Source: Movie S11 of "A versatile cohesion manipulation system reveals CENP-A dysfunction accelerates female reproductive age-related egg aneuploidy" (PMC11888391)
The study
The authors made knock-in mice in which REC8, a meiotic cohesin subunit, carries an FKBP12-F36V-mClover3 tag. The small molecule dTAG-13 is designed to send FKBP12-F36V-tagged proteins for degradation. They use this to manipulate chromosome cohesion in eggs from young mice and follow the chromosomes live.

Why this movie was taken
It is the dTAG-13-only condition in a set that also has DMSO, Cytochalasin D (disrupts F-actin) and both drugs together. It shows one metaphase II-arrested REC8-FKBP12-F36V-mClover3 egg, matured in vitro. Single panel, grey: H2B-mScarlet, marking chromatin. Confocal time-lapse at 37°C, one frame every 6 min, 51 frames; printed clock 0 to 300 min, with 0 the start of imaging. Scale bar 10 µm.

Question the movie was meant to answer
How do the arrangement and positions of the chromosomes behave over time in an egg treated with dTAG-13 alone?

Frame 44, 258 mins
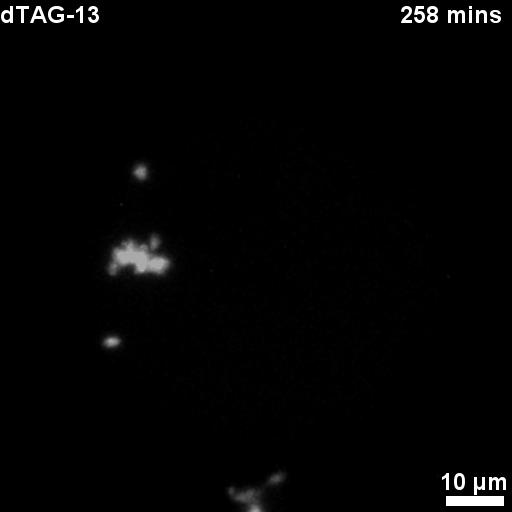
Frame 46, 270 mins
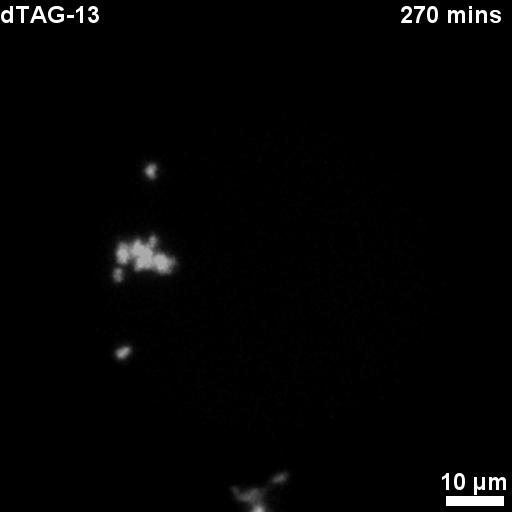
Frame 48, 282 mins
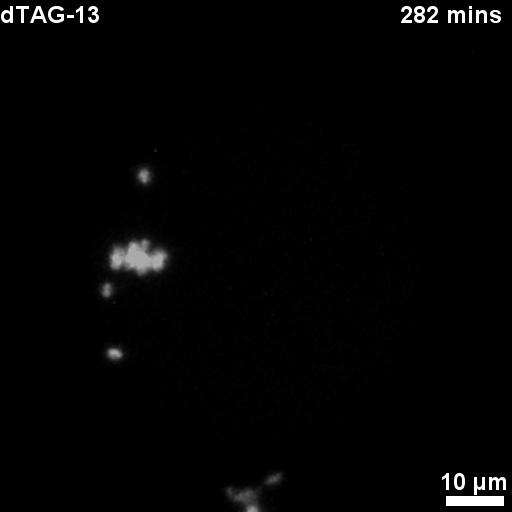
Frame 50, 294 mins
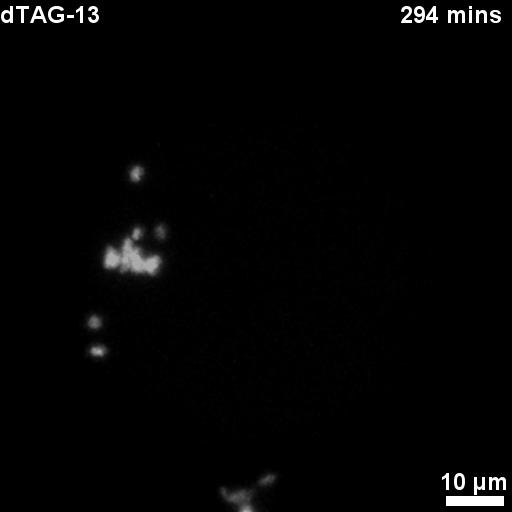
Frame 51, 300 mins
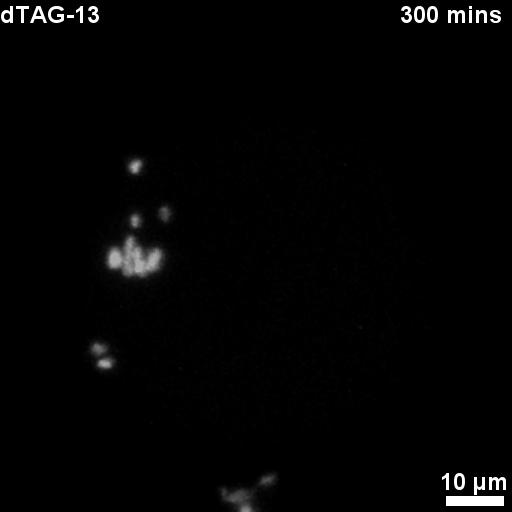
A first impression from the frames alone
A body escapes without its neighbouring chromatin recoiling toward the opposite pole. Frames: the third body separates from the end block at 270 min and travels to nearly 16 µm by 300 min. The adjacent block stays at the equator and even comes into line with the plate by 282 min. The first (24 min) and second (138-144 min) bodies also leave without a matching departure from the same site. Established knowledge: if cohesion between bioriented sisters fails under tension, both should be free to move to opposite poles. Inference: the partner may be held by merotelic attachment or actively realigned, or the body may be an unsplit mono-oriented chromosome. Either would make loss strongly one-sided and would change how body counts map to cohesion loss. Alternatively, the true sister may sit elsewhere in the crowded plate, with its recoil hidden.

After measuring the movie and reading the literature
Chromatin bodies leave without visible partner recoil
In one mouse egg losing its chromosome glue, three of three chromatin bodies that could be followed left the plate with no lasting partner movement seen from the same spot, but the movie cannot show where each body's true partner was, so why this happens is undecided.

The decisive test cannot be run: with one histone colour and no depth, a body's sister cannot be identified. What follows concerns visible recoil only.

An egg arrested in metaphase II holds each chromosome's two sister chromatids at the equator, pulled from both sides. If the cohesin joining them fails, both might be expected to leave, one to each pole. The first reader saw bodies leaving with nothing recoiling from the same place.

Five bodies leave the plate in this one egg. For 3 of 3 that can be followed, no sustained departure from the same site is visible; the last two leave too late to judge. The third body moves from 4.8 to 16.1 µm between 276 and 300 min, while the end block it leaves stays within 0.8 µm of the plate centre. The first leaves downward from 24 min, and nothing clears the plate upward until 138 min.

Several measurements count against a simple one-sided account. The end block shifts about 0.4 µm away from the escape at 276 min before returning. Small opposite buds appear and retract near two of the three escapes. Two bodies leave toward the upper pole at 294-300 min, though from other parts of the plate. A lower-left body had already stepped out at 228 min and merged back.

One-sided phases appear in 2 of 3 other opened eggs with clear escape, S6 and S8, and no escape in the single DMSO egg. The third, with dTAG-13 plus Cytochalasin D, is two-sided from 6 min. In S6 a wide body resolves into two on the same side, as an unsplit chromosome opening later might; that rival stays alive.

My preferred reading, at about 0.45, is that cohesion fails at different times and partners stay at or return to the equator. The nearest paper, from the same laboratory, reports most single chromatids near the equator and about 62% of misaligned ones realigned within three hours. Against it, neither of the two far escapees here returned. Merotelic or lateral attachment, reported for more than 20% of metaphase II chromosomes, could hold a partner, but is untested.

Fig. 4A apparently shows this egg's one-sided start; the paper plots counts, proportions and scattering volume, not partner fate. What remains new is a description in one egg. Re-reading the original z-stacks could exclude partners hidden by depth; identifying sisters would need a centromere label.

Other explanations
1. The true sister moved but is hidden in projection, or is one of the two late upper bodies (about 0.25). For: bright plate, no z, two upper bodies 18-24 min after body 3, transient 0.4 µm block shift. Against: those bodies start 5-11 µm across from body 3; no upper departure follows body 1 for about 114 min.
2. The body is an unsplit mono-oriented chromosome (about 0.2). For: body 3 two-lobed at 270-282 min, body 1 ring-like at 24-30 min; in S6 one wide body at 35 min resolves into two on the same side by 40-45 min (1 event). Against, weakly: half-max areas are similar across movies (medians 3.0, 2.9, 2.8, 2.6 µm²), which cannot separate one from two chromatids; the paper counts such bodies as single chromatids.
3. Imaging artefact (<0.05). Motion is progressive after plate-centring and the DMSO egg is clean.
Merotely and active realignment cannot be told apart here.

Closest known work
Nearest: PMC9858517 (Actin limits egg aneuploidies, 2023), passages opened, checks. Same: partial Rec8 loss in metaphase II mouse eggs, live 3D tracking, most single chromatids near the equator, ~62% of misaligned ones realign, single chromatids repositioned to opposite sides. Differs: TRIM-Away; the passages read do not follow each escapee's own sister. What is left as new: a description of 3 escapes in one egg with no sustained visible recoil at the site, without sister identity.
PMC6680117 (EMBO Rep 2019), passages opened, a check: >20% merotelic or lateral attachments at metaphase II; intact cohesion, no escape.
PMC3149067 (PLoS One 2011), passages opened, a check: uncoordinated cohesion loss and scattering, single chromatids off the plate by centromere label; mitotic cells.
PMC6168270 (JCB 2018), passages opened, a check: acute cohesin decay, unstable attachments, oscillation of isolated chromatids; fly mitosis.
PMC12618256 (published version), passages opened, a check: same system; no partner analysis in what I read.

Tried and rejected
Integrated intensity as a one-versus-two chromatid test: rejected, because the plate looks compressed in display and body intensity drifts (body 1 about 10,000 to 17,500). Half-max area: not discriminating. Up/down counts: threshold-dependent and blind to identity; S12 flickers and the early S8 crop loses bodies below. Lateral-strip kymographs show no mirror track opposite bodies 1-3, but anything within about 3 µm of the plate is hidden. Two searches gave no paper on one sister leaving while its partner stays in oocytes; this is a limited search.

